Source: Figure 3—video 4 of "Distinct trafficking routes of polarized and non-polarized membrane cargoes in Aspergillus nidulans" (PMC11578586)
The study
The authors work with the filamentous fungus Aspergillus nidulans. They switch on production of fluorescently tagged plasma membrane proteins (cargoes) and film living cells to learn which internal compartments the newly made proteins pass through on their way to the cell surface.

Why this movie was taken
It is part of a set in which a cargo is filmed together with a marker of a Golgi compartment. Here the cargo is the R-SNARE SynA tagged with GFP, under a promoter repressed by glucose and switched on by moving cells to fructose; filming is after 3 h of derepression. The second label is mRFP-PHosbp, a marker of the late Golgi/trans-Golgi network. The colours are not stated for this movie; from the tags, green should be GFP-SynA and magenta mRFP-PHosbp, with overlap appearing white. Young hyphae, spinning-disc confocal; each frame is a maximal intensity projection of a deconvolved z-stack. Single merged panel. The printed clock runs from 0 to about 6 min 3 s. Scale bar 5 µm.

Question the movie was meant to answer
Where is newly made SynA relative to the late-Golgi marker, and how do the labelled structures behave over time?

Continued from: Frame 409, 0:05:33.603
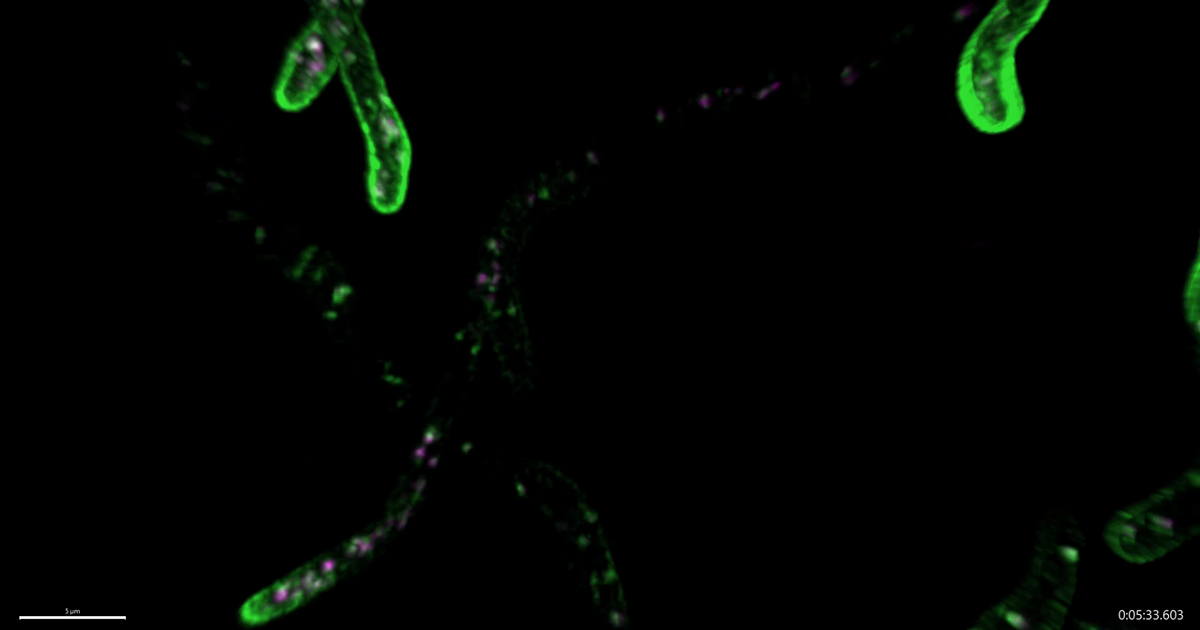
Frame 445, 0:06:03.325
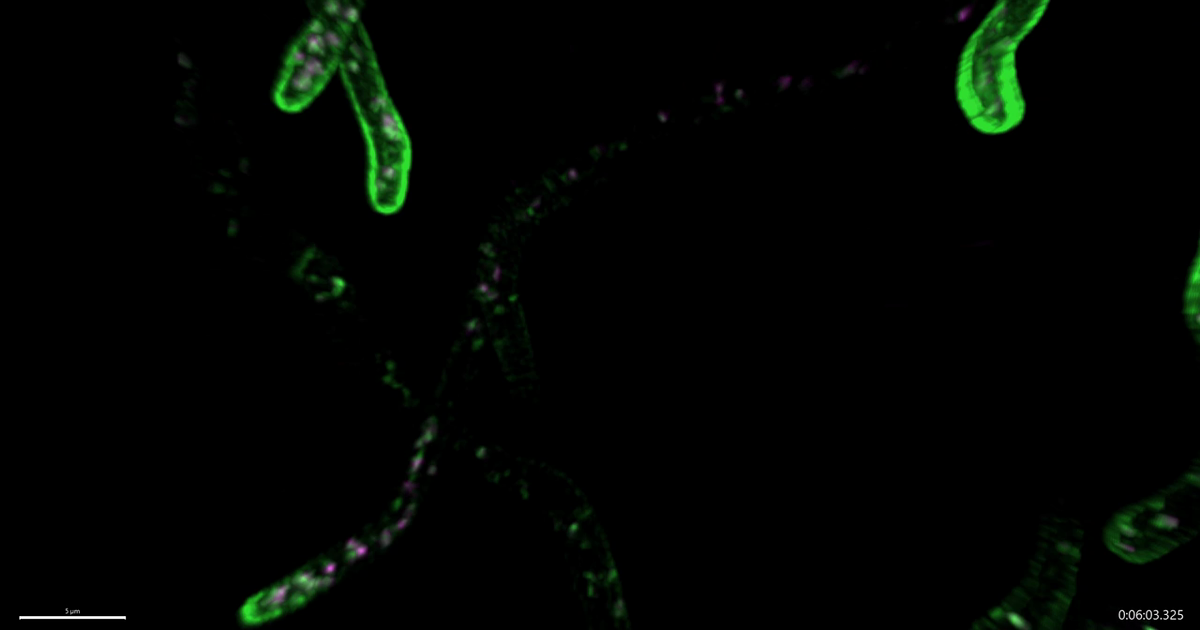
Late-Golgi cisternae are still exchanging states out of phase as the movie ends. In the hypha growing toward the scale bar, the PHosbp-rich cisterna nearest the tip turns paler and mixed from about 5:53, while a mixed one farther back becomes compact and PHosbp-rich almost in place; between them, the compact cisterna from the last note remains PHosbp-rich. In the narrow stretch, the grouped foci disperse into a looser, more mixed row, so their earlier grouping was probably proximity rather than lasting fusion.

In the faint hypha, the joined SynA body persists without clear PHosbp gain, so late recruitment there remains unsupported. The septum-like SynA band is where it was at the start, within about 0.1 µm.

Over six minutes the tips of the surface-labelled hyphae have advanced by roughly 0.3 to 0.6 µm, so exocytosis is still extending them slowly. At the scale-bar tip the apical surface pool holds steady while the flank signal ends about a fifth lower. SynA occupies both PHosbp-negative and PHosbp-positive membranes, and several sites gain PHosbp nearly in place. This is compatible with cargo passing through maturing late Golgi, but steady-state labelling cannot exclude recycled SynA.

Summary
Fructose has switched on GFP-SynA, an R-SNARE that rides on secretory vesicles. At 0:00 SynA already outlines several hyphae and is densest at some tips, so three hours were enough for delivery to the surface. Inside, SynA occupies scattered membranes, some with the late-Golgi probe PHosbp and some without. Late-Golgi cisternae mostly move little while their composition changes. Several sites became PHosbp-rich within tens of seconds, including one behind the scale-bar tip by 0:49, one in the faint curved hypha by 2:17 and one nearest the scale-bar tip by 5:23. Others lost PHosbp, and two were followed through both phases: a cisterna in the rear of the faint hypha (gain from 0:40, loss by 2:17) and the one in the curved hypha (gain from 1:47, loss by 3:16). Changes were not synchronised. The PHosbp-rich or mixed phase of about 1 to 1.5 min resembles the roughly 1 min that another recycled cargo, chitin synthase, spends in late Golgi here (PMC5880334). This fits cisternae gaining PI4P and Arf1, recruiting the probe, then losing it. A SynA-rich body also moved about 1 µm into the apical dome (1:08–1:28). Tips advanced about 0.3 to 0.6 µm by 6:03, so slow growth continued. At the scale-bar tip the apical pool stayed steady and the flanks ended about a fifth dimmer; the brightest hyphae partly saturate the display, which would hide small changes. New images come only every 5 s, so departing carriers were not resolved.

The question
The movie answers partly. SynA and PHosbp share many cisternae, most clearly behind the scale-bar tip and in the surface-labelled hyphae (0:00, 2:17, 3:26, 6:03). Overlap is incomplete: PHosbp-rich puncta with little SynA occur in the curved and distant thin hyphae (0:00, 2:17), and SynA-only puncta and a SynA thread (2:32–2:46) also occur. Labelled structures change composition nearly in place, with occasional drift (about 1.4 µm by 5:04). SynA-bearing membranes gaining PHosbp (0:40–1:08, 3:40) support passage through maturing late Golgi. However, SynA sometimes rises as PHosbp falls (1:09–1:47), as recycling would also produce. SynA is already at the surface, so recycled protein cannot be separated from newly made protein, and projection may superimpose neighbours.

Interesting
1. Hyphae differ strongly in surface SynA, and the faint ones do not catch up in six minutes. Uneven derepression is likely, although focal depth contributes. That the surface difference is real for the brightest hyphae is fairly certain; its cause is not. Co-expressing a constitutive surface marker and filming from the start of derepression would test it.

2. In strongly labelled hyphae, SynA extends along the flanks, although endocytosis near the tip is known to help keep SynA polarised (PMC12925633). High expression may exceed retrieval capacity, or SynA may diffuse past it. Moderately sure of the pattern, unsure of the cause. Photobleaching, endocytosis mutants and comparison with native-level SynA would help.

3. A straight SynA band about 1.9 µm long crosses the faint hypha at one fixed place (0:00–6:03) without clear PHosbp, while puncta rearrange beside it. It is very probably the plasma membrane of a septum; a companion SynA movie shows a similar band. SynA is thus probably delivered to septa even where the outer surface is faint, though whether by directed exocytosis or diffusion is unknown. A cell-wall stain or septal marker, and photobleaching of the band, would decide.

